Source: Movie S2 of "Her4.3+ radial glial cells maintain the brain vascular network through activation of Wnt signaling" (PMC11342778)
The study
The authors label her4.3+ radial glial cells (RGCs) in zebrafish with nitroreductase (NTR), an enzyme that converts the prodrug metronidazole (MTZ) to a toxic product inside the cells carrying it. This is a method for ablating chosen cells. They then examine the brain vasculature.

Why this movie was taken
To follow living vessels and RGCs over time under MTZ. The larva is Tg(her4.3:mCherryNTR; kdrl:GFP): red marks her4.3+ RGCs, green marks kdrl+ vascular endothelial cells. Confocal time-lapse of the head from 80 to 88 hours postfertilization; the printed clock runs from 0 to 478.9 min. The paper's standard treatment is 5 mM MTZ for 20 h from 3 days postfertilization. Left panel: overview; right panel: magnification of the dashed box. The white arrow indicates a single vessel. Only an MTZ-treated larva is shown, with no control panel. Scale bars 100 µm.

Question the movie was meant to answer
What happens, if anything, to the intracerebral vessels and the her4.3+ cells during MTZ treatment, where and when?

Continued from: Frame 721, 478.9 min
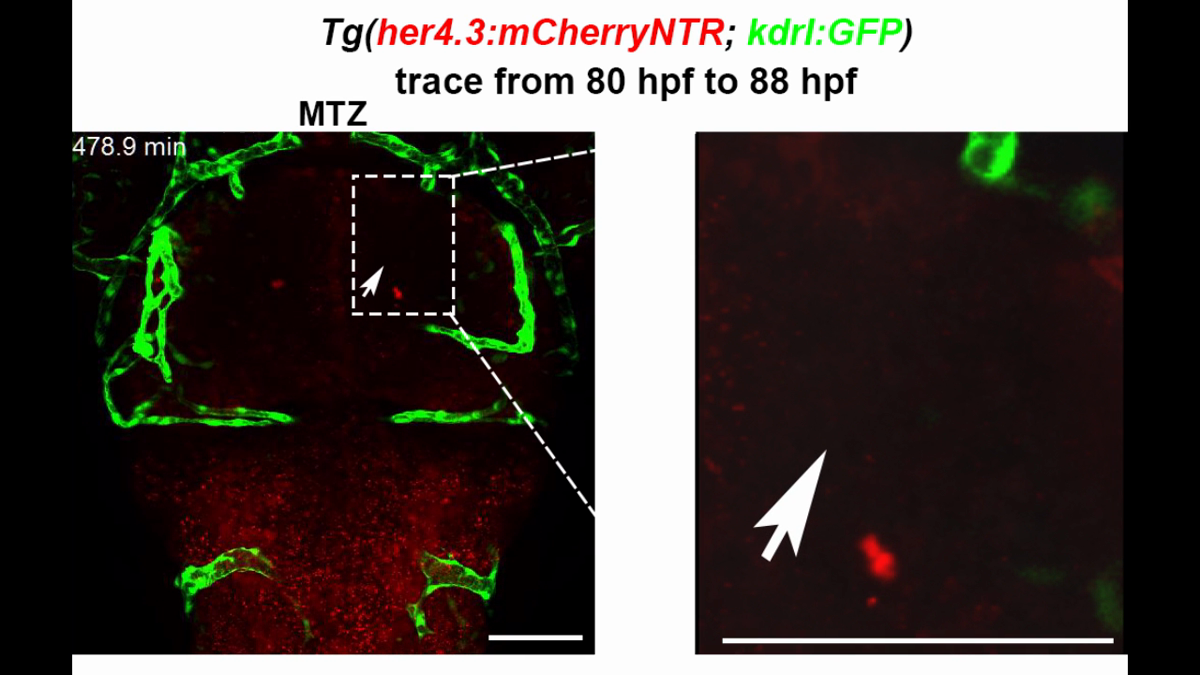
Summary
Radial glia are progenitors and scaffold for the larval brain, and in other work they supply vessels with contact and signals such as Wnt and VEGF ligands. Here NTR should make MTZ toxic inside her4.3+ cells, so harm to endothelium, which lacks the enzyme, should be indirect. her4.3 mCherry is punctate at 0 min, but so it is in a DMSO-treated larva of the companion movie (Movie S1), so puncta alone are not injury.

For about five hours the arrowed midbrain vessel stayed connected and lumenized. Its side limb faded at the far end (50–60 min), its junction gained lumen (190–250 min) and the thin strand briefly widened (260–280 min). Around it the inner midbrain network paled from about 80 min, to about half its starting area by 309–319 min, and midbrain her4.3 puncta fell by about a third. Between 319 and 329 min the inner network dropped to a third of what remained and puncta halved. Continuity was then lost from medial to lateral; isolated patches remained at 389 min and were gone by 399, with puncta near a tenth of their start by 409. Large outer vessels stayed bright to 479 min. Hindbrain puncta persisted, though that signal eased by about a third after 319 min.

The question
Largely yes, for what disappears; not for why. Intracerebral vessels and midbrain her4.3 signal decline together under MTZ, slowly at first and then mainly at 319–399 min, while outer vessels persist. Frames at 0, 20 and 69.8 min show the intact network; 319.3 min shows the arrowed vessel open amid a paler one; 478.9 min shows it absent. In the companion movie the DMSO larva keeps its whole network for 420 min, with her4.3 signal down only about a tenth, while a second MTZ larva loses its inner vessels by about 400 min. Imaged depth does shift here: outer and hindbrain vessels come and go. But a hindbrain loop and the lateral trunk return to view without the inner network, so depth is unlikely to be the whole cause. The endothelium fades in place instead of retracting, and neither glial nor endothelial death is shown directly. MTZ without NTR is not shown, so causation by glial loss remains unproven.

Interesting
1. mCherry-positive clusters, scattered in the midbrain from the start, enter the magnified region from about 210 min, travel tens of micrometres, reverse and regroup while nearby vessels hold position. They may be debris inside microglia; moderately confident that something motile carries them, less that MTZ made the cargo, since red bodies also occur in the DMSO larva, where a blood-cell DsRed reporter confuses the source. Test with an mpeg1 reporter in DMSO and MTZ larvae, and by depleting microglia with pu.1 or irf8 loss.

2. Outer vessels persist while inner ones vanish, in two MTZ larvae. Inner endothelium may depend more on radial glia, or deep vessels may be hidden by clouded tissue or lost depth. Moderate confidence in a true difference. Glial effects vary by region: radial glia ablation increases venous sprouting around the spinal cord (PMC5123865). Test with full-depth stacks, blood-flow dye, and MTZ without NTR.

3. The junction enlarges its lumen and the strand briefly widens before the network disappears, and open tubes then dim without collapsing, unlike ordinary midbrain pruning, which thins and collapses (PMC3419171). Changing pressure or stressed, dying endothelium may be responsible. Fairly confident in the shape changes, not in their cause. Test with a caspase reporter in endothelium, fast imaging of labelled red cells, and by altering heart rate.

